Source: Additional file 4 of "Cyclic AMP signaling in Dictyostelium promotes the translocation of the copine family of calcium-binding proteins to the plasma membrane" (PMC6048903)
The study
Copines are calcium-dependent phospholipid-binding proteins. The authors express five Dictyostelium copines, each tagged with GFP, in the wild-type axenic strain NC4A2, and study where they are in the cell and how they bind membranes and lipids.

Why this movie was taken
It is one of a set of movies, one per tagged copine plus GFP alone, of live cells given cAMP, the natural signal of starving cells. Here the cell expresses copine B with GFP at its N-terminus (GFP-CpnB); green shows where the tagged protein is. Cells were starved for 1 h, pulsed with 50 nM cAMP every 6 min for 5 h, then plated in buffer with caffeine (which stops them making their own cAMP) and 2 mM calcium. cAMP solution (5 µM) was added to the whole dish. Single panel, laser scanning confocal, 60× oil objective; 16 frames, 3 s apart after stimulation, played at 2 frames per second. No clock or scale bar is visible in the frames supplied; it is unsure whether the first frame is before or after cAMP addition.

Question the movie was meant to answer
Does the distribution of GFP-CpnB in the cell change after cAMP is added and, if so, where, when and for how long?

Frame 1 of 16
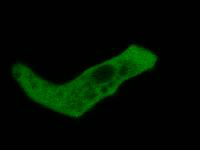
This is a starved, aggregation-competent *Dictyostelium* cell, and its copine B is still mostly dissolved in the cytosol. GFP-CpnB fills the cell body almost evenly, with no continuous rim at the plasma membrane. The cell is long and bent, as expected after hours of cAMP pulses, which drive polarity and expression of the cAMP receptor cAR1. The broader end, rich in GFP-CpnB and free of large organelles, is probably the leading pseudopod, though one frame cannot show direction. Its stronger signal may simply reflect more cytosol there rather than membrane binding. The protein is largely excluded from one large oval compartment, more probably the nucleus than a vacuole: a companion cell with CpnB tagged at its other end has a similar one, while a companion cell with free GFP, which is small enough to enter nuclei, shows only small dark vacuoles. Several smaller excluded compartments are probably vacuoles.

From other work, cAMP acting through cAR1 and G proteins triggers a calcium rise within seconds, along with phosphoinositide signalling and actin remodelling. Copines carry two C2 domains, which bind acidic phospholipids when calcium rises, and an A domain thought to bind partner proteins. Caffeine blocks the cell's own cAMP relay, so the added dose should dominate. The test is whether that signal moves CpnB from cytosol to membrane, and whether it returns. This frame serves as a resting-like reference, although cAMP may already have been added.

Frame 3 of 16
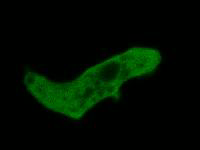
The cell is crawling with its broad end leading, and its copine B is still cytosolic. Over about 6 s the narrow end is drawn in steadily while the broad end rounds out and edges forward, carrying the large oval compartment with it. This supports the earlier guess about polarity. The rear moves further than the front, so the cell shortens slightly. Myosin II contraction probably pulls in the tail while actin polymerisation pushes the front, but neither is labelled. It could be an early cringe, the brief contraction known to follow uniform cAMP, or ordinary tail retraction. A small side projection also grows from the flank near the vacuoles.

GFP-CpnB enters this projection but forms no continuous rim there, at the front or around the large compartment. A round compartment that excludes it becomes distinct at the tail tip, possibly a filling contractile vacuole or a vesicle entering the focal plane. Membrane recruitment is therefore not yet detectable.

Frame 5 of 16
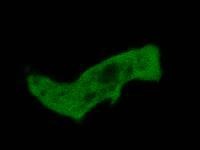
The leading pseudopod now spreads sideways instead of pushing on: over about 6 s its rounded tip becomes a broad, flat edge with two corners, while its foremost point barely advances. Actin polymerisation has probably shifted toward the flanks of the front, as when a pseudopod begins to split. Uniform cAMP, which gives no direction, could cause this, but so could ordinary crawling. The tail still draws in slightly, but the cell body's forward movement drops to about a third of its earlier pace. The cell nevertheless stays long and polarised, so it is pausing rather than rounding up, which weakens the earlier idea of a full cringe. The side projection lengthens and hooks rearward.

GFP-CpnB fills the widened front right up to its edge without a continuous brighter rim, and none outlines the internal compartments. CpnB therefore remains cytosolic; any calcium rise has not yet produced detectable membrane binding, or the stimulus has not taken effect. The tail-tip compartment fades over successive frames while a second one just behind it becomes distinct. The fading fits a contractile vacuole emptying, although either compartment may simply have shifted through focus.

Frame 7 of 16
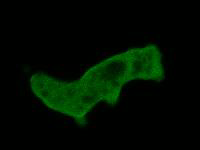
Copine B is beginning to move from the cytosol to the plasma membrane. Between frames 6 and 7, a thin line of GFP-CpnB appears along the convex rear flank, the opposite flank beside the large compartment and the notch behind the side projection, while the cell interior dims by about a tenth. A focus change or bleaching could dim the interior, but would not readily explain a new rim, so recruitment is the better reading. It is still faint and patchy, and the concave flank of the tail and the front face show no clear line. Calcium rising after cAMP may have let the C2 domains bind acidic lipids of the inner leaflet, though a change in those lipids could also contribute. The onset is about 18 s after the first frame, though its delay from cAMP is unknown.

The rim is not confined to the leading edge, as expected for a uniform stimulus. No clear ring surrounds the large compartment; the bright strip ahead of it is probably cytosol squeezed against a second compartment.

The cell's forward movement has almost stopped, but its surface stays active: the side projection becomes blunt and broad, and a new knob emerges from the rear flank within 3 s. That speed would suit a bleb, but actin-driven extension remains possible.

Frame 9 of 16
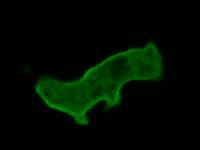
Copine B is now clearly accumulating at the plasma membrane at the expense of the cytosol. The GFP-CpnB rim changes modestly in the first 3 s, then brightens sharply in the next 3 s, along the convex rear flank, the opposite flank beside the large compartment, the side projection and a patch at the tail tip, while the interior falls to roughly four fifths of its resting level. This strengthens the recruitment reading. Calcium engaging the C2 domains is a candidate cause, but calcium is not reported. Other work puts the calcium peak about 12–20 s after cAMP (PMC13696953) and finds that some copines respond too late to be following calcium alone (PMC6679068), so lipid changes may help hold CpnB at the membrane.

Binding looks uneven: the broad front face gains only a faint line and the concave tail flank almost none. Both of those edges are also more diffuse than the flanks that carry a rim, so a sloping membrane may hide bound protein there; fewer suitable lipids or partners remain possible. The large compartment still has no ring, and the bright strip ahead of it has gone, consistent with transient cytosol rather than bound protein.

The tail keeps retracting while the front face stalls, and one front corner sharpens into a small protrusion. The rear knob persists and fills with GFP-CpnB; bleb or pseudopod remains unresolved.

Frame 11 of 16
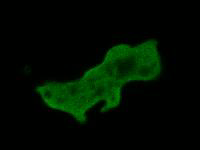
Copine B is leaving the plasma membrane and returning to the cytosol. The GFP-CpnB rim softens slightly in the first 3 s but still lines the flanks; in the next 3 s it falls back to about its strength at onset, while the interior recovers about half its loss and the vacuoles again stand out as excluded spaces. This recovery argues against bleaching as the cause of the earlier dimming, although a focus shift could blur some of the rim. Release is uneven: remnants persist along the convex rear flank, the side projection and the underside of the front. Clear membrane binding has therefore lasted roughly 9–12 s. Falling calcium could release the C2 domains from acidic lipids as pumps clear it, but lipid changes could contribute.

The cell also pushes out a new protrusion from the flank beside the large compartment, first a shoulder, then a broad dome within 6 s. The shoulder still carries a CpnB rim; 3 s later the dome is filled with GFP-CpnB but has lost that line, ahead of the remnants elsewhere. Renewed actin polymerisation could drive it, since a second burst follows uniform cAMP at about 20–25 s in other work (PMC3795335); a bleb is also possible. The tail tip narrows to a point, losing its bright CpnB patch.

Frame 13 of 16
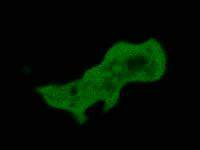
Copine B has completed its return to the cytosol, and the cell has resumed pushing its front forward. The last GFP-CpnB remnants along the flanks and side projection fade and the interior brightens to its starting level, so the even, resting-like distribution is restored within about 6 s. Because the full signal comes back, the earlier dimming was not bleaching. No second binding phase appears, although cAMP presumably remains in the dish. Receptor pathway adaptation and calcium clearance could explain a single transient, but neither is measured.

The stalled front face bulges into a smooth, rounded edge, while the flank dome broadens and merges with it. The tail tip stays almost fixed, so the cell lengthens, probably through renewed actin polymerisation. GFP-CpnB fills the advancing front as a broad zone of cytosol, not a membrane line, so this protrusion proceeds without detectable CpnB enrichment at its edge.

The large compartment is carried forward. A small compartment near the tail tip darkens and then vanishes within 3 s, which suits contractile vacuole discharge, though movement out of focus remains possible; a second one farther forward stays.

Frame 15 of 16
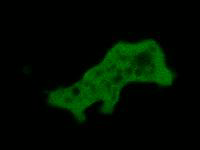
Copine B stays in the cytosol while the cell returns to ordinary polarised crawling. About 12 s after the rim collapsed, GFP-CpnB shows no second recruitment to the plasma membrane or any compartment, so the visible response remains a single transient.

The rounded front first flattens and sharpens at one corner; within the next 3 s that corner extends as a blunt, organelle-free pseudopod, probably driven by local actin polymerisation. GFP-CpnB fills it evenly, like cytosol, which again suggests that protrusion does not require detectable CpnB enrichment at the edge.

The pointed tail holds for 3 s, then snaps forward into a blunt end, leaving a faint thread behind. This suggests an adhesion giving way under tension, probably from myosin II contraction, and a retraction fibre. The side projection blunts at the same time.

Several small compartments excluding CpnB become clearer in the cell body, perhaps contractile vacuole bladders refilling or vesicles entering focus.

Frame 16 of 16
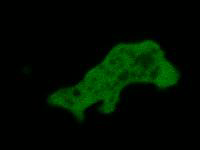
The cell puts its growth into one pseudopod while copine B stays cytosolic. In 3 s the front corner swells into a broad, rounded lobe without visible organelles, while the neighbouring corner rounds off and draws back slightly. One protrusion is probably winning over the other, with actin polymerisation concentrating there. GFP-CpnB fills the lobe evenly, without a brighter rim. The tail tip hardly moves after its snap, and its faint thread is no longer evident. The compartments excluding CpnB keep roughly the same size as they are carried along, so no vacuole filling is evident here.

About 12–15 s after the rim collapsed, no second recruitment has occurred. In this cell CpnB therefore made one visible round trip from cytosol to plasma membrane and back, starting about 18 s into the movie, peaking near 24 s and largely over by 33 s. A companion cell expressing free GFP forms no such rim, so shape change or cytosol alone is an unlikely explanation. The trip fits transient calcium-dependent binding, possibly with lipid changes, but calcium was not imaged and the delay from cAMP remains uncertain.

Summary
Copine B is a soluble protein that can bind membranes reversibly, and in this starved, polarised *Dictyostelium* cell it made one round trip to the plasma membrane. From 0 to about 15 s, GFP-CpnB filled the cytosol while the tail retracted, the front widened and stopped advancing from about 9 s, and the cell's crawling nearly halted. A faint rim appeared at about 18 s, brightened sharply along the flanks, side projection and tail tip by 24 s while the interior dimmed to about four fifths, fell back to its onset strength by 30 s and was almost gone by 33 s. By 36 s the cytosol looked resting-like again, and it stayed so to 45 s. From other work, cAMP acting through its receptor raises cytosolic calcium, which may let the C2 domains bind acidic lipids, with calcium clearance releasing them. However, some copines respond later than the calcium transient (PMC6679068), so lipid changes may contribute. A flank dome started as a shoulder at about 27 s, front advance resumed by 33–36 s, the tail snapped forward near 42 s, and one pseudopod dominated by 45 s, probably through actin polymerisation and myosin II contraction, neither labelled.

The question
Yes, the distribution changes: GFP-CpnB moves from cytosol to plasma membrane and returns. The rim is absent in frame 5, faint in frame 7, strongest in frame 9, back to its onset strength in frame 11, barely detectable in frame 12 and absent in frames 13 to 16. It covers the convex rear flank, the opposite flank toward the front, the side projection and the tail tip, but is weak at the front face and the concave tail flank; no internal compartment gains a clear ring. Clear binding lasts roughly 9–12 s. The full signal returns, which rules out bleaching. In the companion movies a cell with free GFP forms no rim, and a cell with CpnB tagged at its other end forms one over about the same frames. The movie answers where and how long for this one cell, but when only partly, because the moment of cAMP addition is uncertain. Starved cells can also show spontaneous copine A transients (PMC1327671), so attributing the change to cAMP or calcium still needs unstimulated and calcium-depleted controls, and more cells.

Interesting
1. Copine B seems to bind some flanks more than the broad front face and the concave tail flank, despite a uniform stimulus. Moderately sure of the pattern, but not of the cause: the weakly labelled edges are also the diffuse ones, so a sloping membrane may blur a rim that is really there. A front or flank poor in suitable lipids remains possible. Test: co-image a uniform membrane marker and a phosphatidylserine or PIP2 sensor in z-stacks.

2. A flank bulges as a shoulder while it still carries a CpnB rim, and 3 s later the resulting dome has lost it, before the remnants elsewhere fade. Copine release might permit protrusion, the bulging might strip or dilute the bound protein, or both might follow the cAMP response, whose second actin burst comes at about 20–25 s in other work (PMC3795335). The timing is clear, the link speculative. Test: image an actin reporter with GFP-CpnB in many cells, and compare protrusion timing in *cpnB*-null cells.

3. A faint GFP-positive spot stays fixed where the tail had been, visible in frames 4 to 16 and ring-like in a few of them. It could be a membrane vesicle shed by the tail: migrasomes labelled by copine E have been described in *Dictyostelium* (PMC12887596). Low confidence, because it is dim, barely resolved and could be debris. Test: label membrane and cytosol separately and track spots behind crawling cells.

